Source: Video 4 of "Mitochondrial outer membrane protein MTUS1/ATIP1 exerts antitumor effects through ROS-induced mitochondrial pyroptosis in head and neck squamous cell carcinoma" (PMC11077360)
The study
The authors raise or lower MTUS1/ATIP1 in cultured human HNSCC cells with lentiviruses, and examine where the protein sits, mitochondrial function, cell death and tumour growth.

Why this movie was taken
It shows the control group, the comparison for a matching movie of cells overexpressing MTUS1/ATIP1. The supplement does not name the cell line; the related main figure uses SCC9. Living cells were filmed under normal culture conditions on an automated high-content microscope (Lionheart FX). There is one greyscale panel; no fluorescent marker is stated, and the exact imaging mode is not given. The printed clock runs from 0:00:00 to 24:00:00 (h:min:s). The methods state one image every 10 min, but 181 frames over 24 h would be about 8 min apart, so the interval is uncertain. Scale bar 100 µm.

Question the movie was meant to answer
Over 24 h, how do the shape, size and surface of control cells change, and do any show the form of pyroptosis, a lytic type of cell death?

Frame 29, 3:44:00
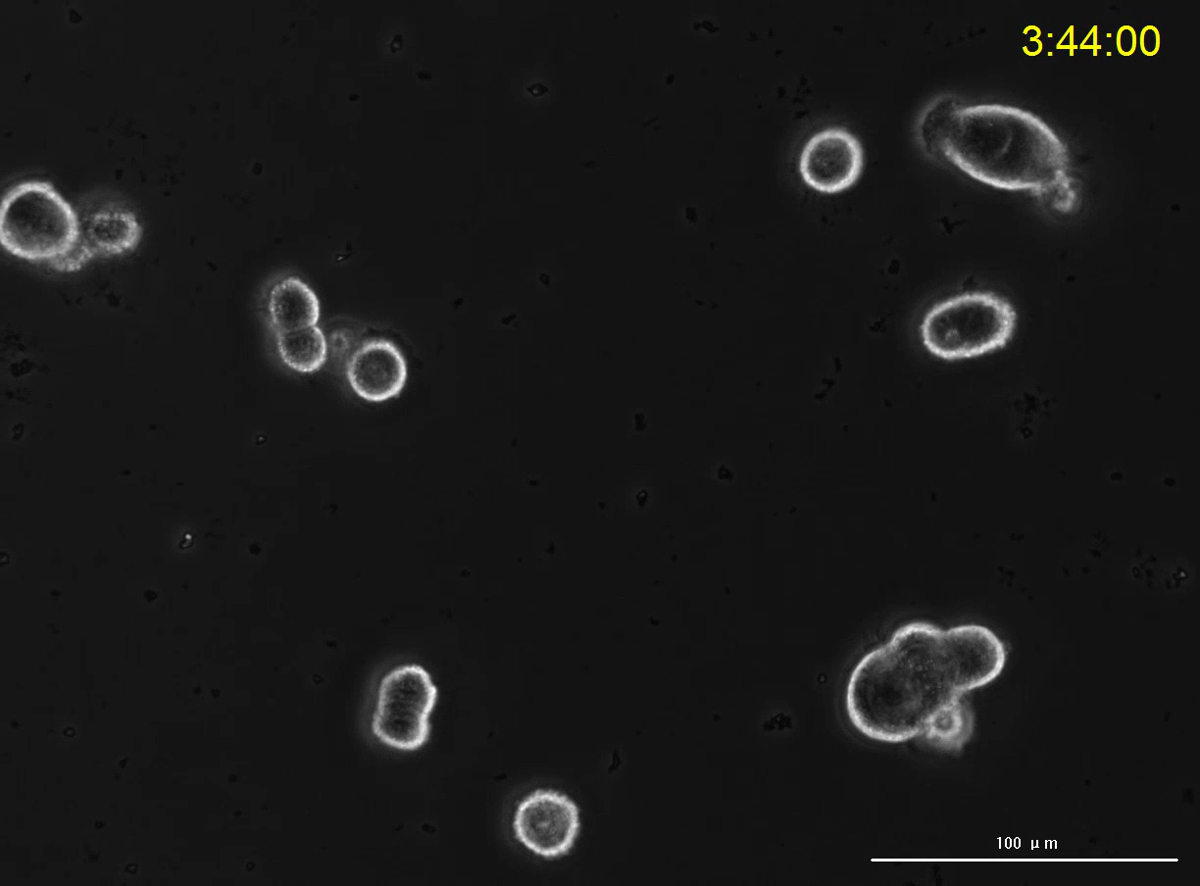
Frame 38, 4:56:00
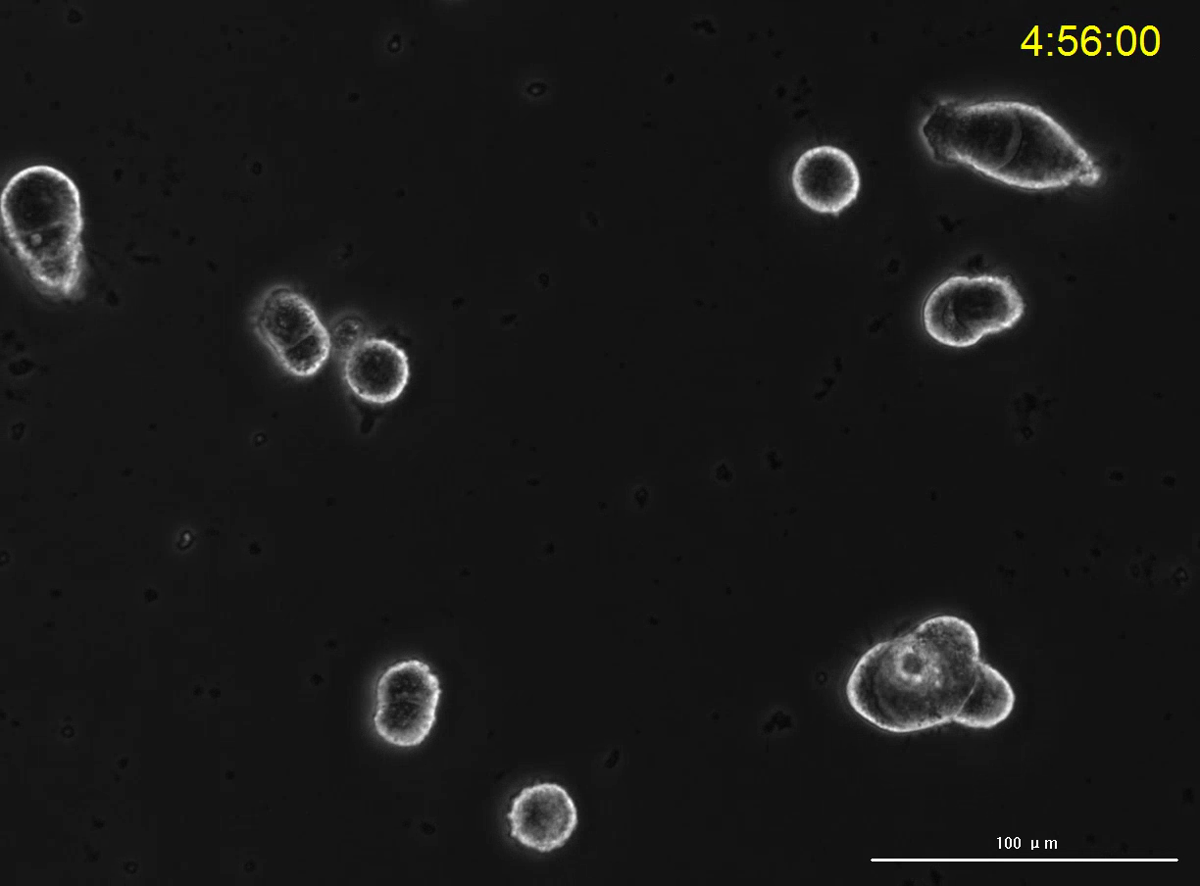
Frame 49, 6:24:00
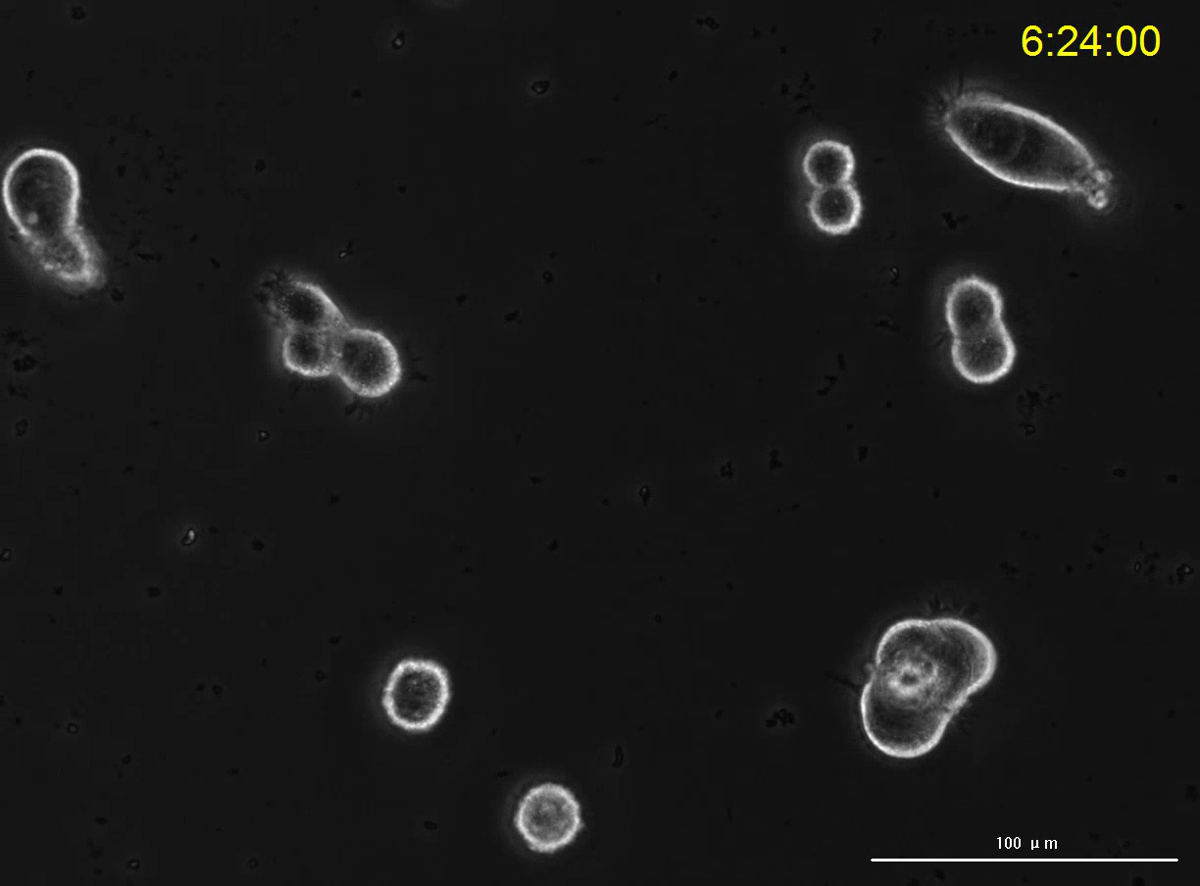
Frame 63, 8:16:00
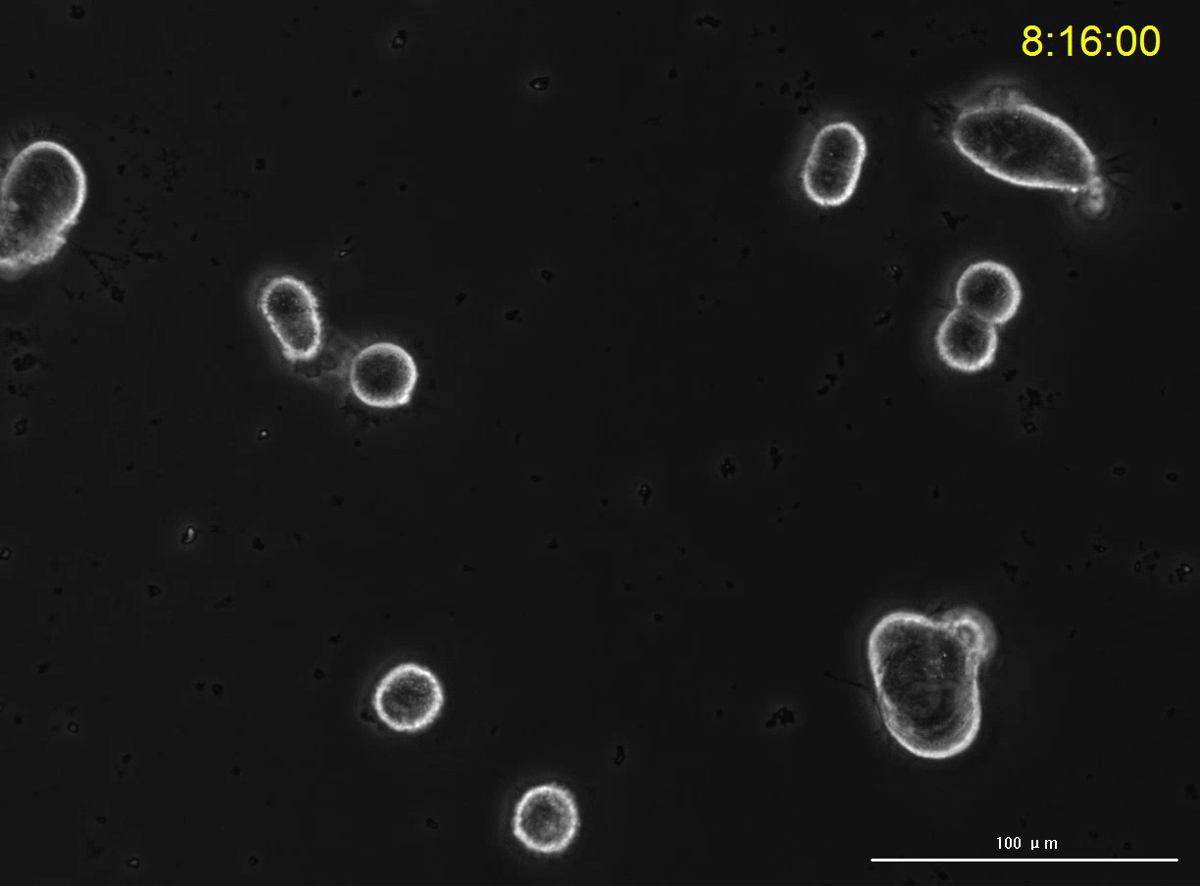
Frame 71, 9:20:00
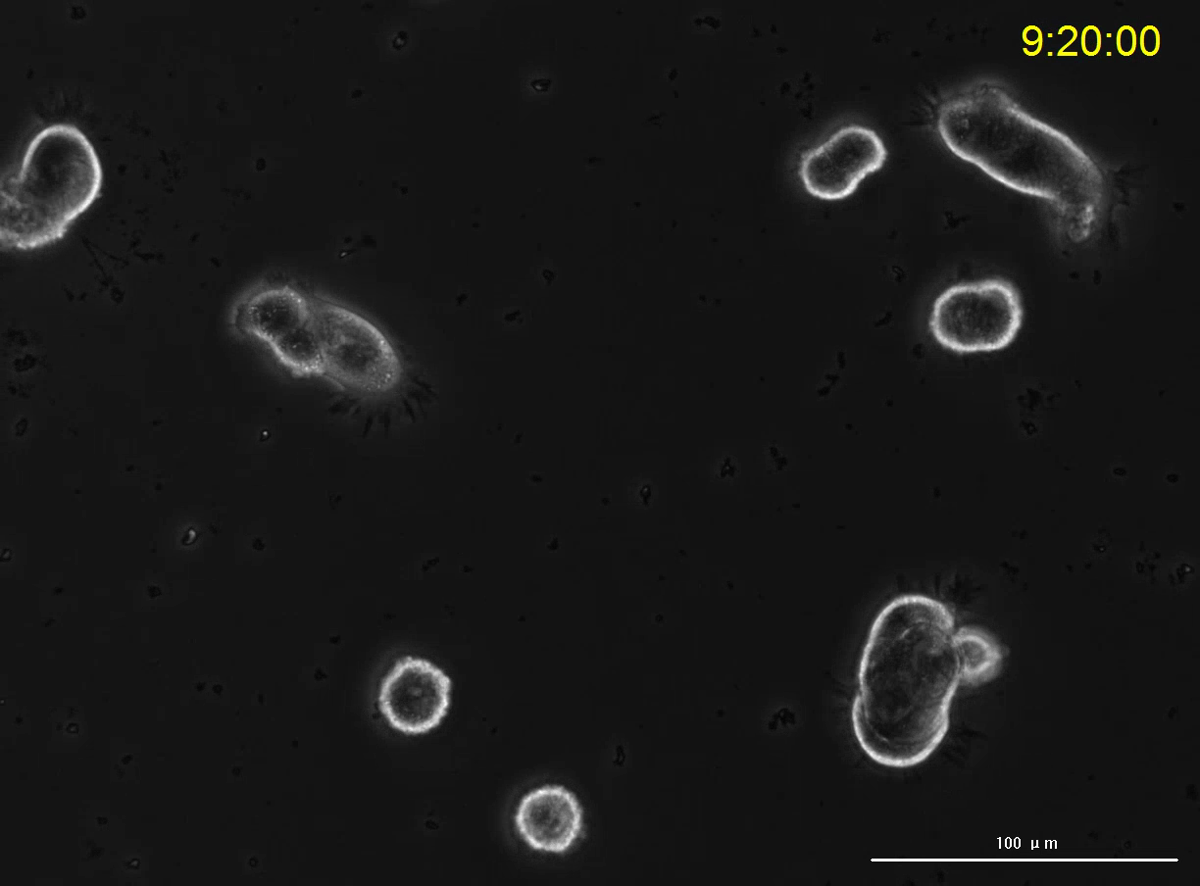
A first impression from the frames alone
An isolated pair goes from birth to second division, apparently doubling in volume, without ever spreading. The pair is born between 0:56 and 1:04, compacts into one sphere and shows no lamella. Its members divide separately at about 21:44 and 22:32, a cycle of roughly 21 h. By the notes' sizes the compacted sphere grows from about 22 to 28 µm; if spherical, volume roughly doubles, and each partner regains its parent's size of about 22 µm before dividing. Normal adherent epithelial cells usually need spreading and integrin signalling to cycle, so growth and division here may rely on cell-cell contact or very weak attachment. The body's fixed position suggests it is not fully unattached. It is one lineage.

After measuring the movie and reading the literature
Round cancer cell pair divides without spreading flat
In one of two round pairs whose birth was filmed, two head-and-neck cancer cells grew and each divided again about 21 hours later without flattening, although the clump stayed tethered in place and put out small thin protrusions.

The tests that would decide the mechanism could not be run: the movie has no adhesion marker, no cell-cycle marker and no view of the underside. What follows is what can be seen.

Can a head-and-neck carcinoma pair grow and divide without first flattening? In one of two isolated pairs whose birth was filmed, yes. Pair A is born between frames 8 and 9, compacts into a near-sphere in about 5.5 h, loosens into two spheres, and each divides, at frames 164-165 and 170-171. The interval is 20.7-21.5 h on the printed clock. Divisions 48 min apart argue against a binucleate cell. The other pair, C, stayed round for about 8 h, then spread against a neighbour before dividing again.

Growth is real. Outline volume rises x1.7, and a threshold-free rim measure rises x2.0 with steady rim width and brightness. Daughter-to-member ratios vary with method, from x1.7 to 3.7, so 'doubling' is approximate.

The claim of no lamella fails. Phase-dark protrusions up to 8.5 µm appear from about 8 h. The body stays within about 10 µm with a plateauing displacement, suggesting tethering. It was unspread, not shown to be unattached.

Other results cut against simple readings. Body B shows similar edge texture, doubles in rim volume and does not divide in 24 h, though its birth was unseen. It is probably itself a pair, so neither contact nor protrusions predict division. In the overexpression movie the one round cell I followed divided and its daughters compacted, but they did not grow and broke up; overexpression may explain that.

The best explanation is ordinary relaxed anchorage dependence with weak contact to plastic. That cell-cell contact replaces integrin signalling remains untested, because no unpaired cell was followed through a cycle.

The source paper does not discuss this. Passages read cover only pyroptotic shape, and Figures 3A and S3A show round control bodies without following them. The principle is already known: cycling cells proliferate without spreading when MAPK is active (PMC3535415), joined round cells cycle in suspension (PMC3741384), and some but not all oral carcinoma lines grow without anchorage (PMC13614555, PMC6826992). What is left is one clean descriptive lineage. A useful test would film singles and pairs on adhesive and non-adhesive wells with adhesion imaging and E-cadherin block.

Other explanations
1) True anchorage independence sustained by cell-cell contact. For: tight compaction and septum. Against: confinement and protrusions; members loosen before dividing; B, probably also a pair (two lobes at frames 117-119), did not divide. No unpaired cell was followed through a cycle, so contact cannot be isolated. About 0.08.
2) Sufficient adhesion footprint hidden beneath the body, in a cell that is simply slow to spread. For: sister pair C, with similar but longer spikes, did spread. Against: no broad lamella ever emerges from A. Not separable from the best explanation by phase contrast; included in its 0.75.
3) Failed cytokinesis, or lobes of one cell re-cleaving. Against: asynchronous divisions into four bodies. Persistent midbody links, as in PMC3741384, are not excluded. About 0.1.
4) Growth is a halo or focus change. Against: threshold-free ridge doubles while rim width and brightness are steady. About 0.03. B grew over the same period, which could suggest a shared imaging change, but A's steady rim argues otherwise.

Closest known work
Nearest: PMC3535415 (opened, passages): N2A, CHO and GEβ1 cells proliferate without stress fibres, focal adhesions or spreading if MAPK is active. Same: cell cycle completed while rounded. Differs: drug-rounded synchronised non-HNSCC cells.
PMC3741384 (opened, passages): cells lacking the suspension G1 block cycle repeatedly as joined round lobes; abscission waits for adhesion. Differs: fibroblast-like mouse cells, detached.
PMC13614555 (opened): oral SCC lines aggregate and proliferate on non-adhesive plates; bulk assays.
PMC6826992 (opened): SAS and KB grow and form spheres in suspension; HSC3, HSC4, Ca9-22 do not. Line-dependent; SCC9 not among the lines.
PMC4728454 (opened): six HNSCC lines form spheres at ultra-low adhesion, with lower Ki67 than monolayer.
Left as new: one filmed HNSCC lineage from birth to second division, with compaction then loosening before mitosis. Descriptive only.

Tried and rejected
Single-region phase-correlation drift gave a spurious jump of about 150 px late in the movie and was replaced by debris-based correlation limited to 20 px steps. Outlines after frame 164 merge halos and were discarded. The first dark-ring measure caught debris near B; its replacement still has a halo floor. The tracker left the overexpression cell after about frame 137, so only frames up to 126 are used. A second round pair D (right; birth not seen) had one member divide at frame 67, but a full cycle cannot be claimed and a second member's division is not established. Seven searches were run; none gave a time-lapse HNSCC match.

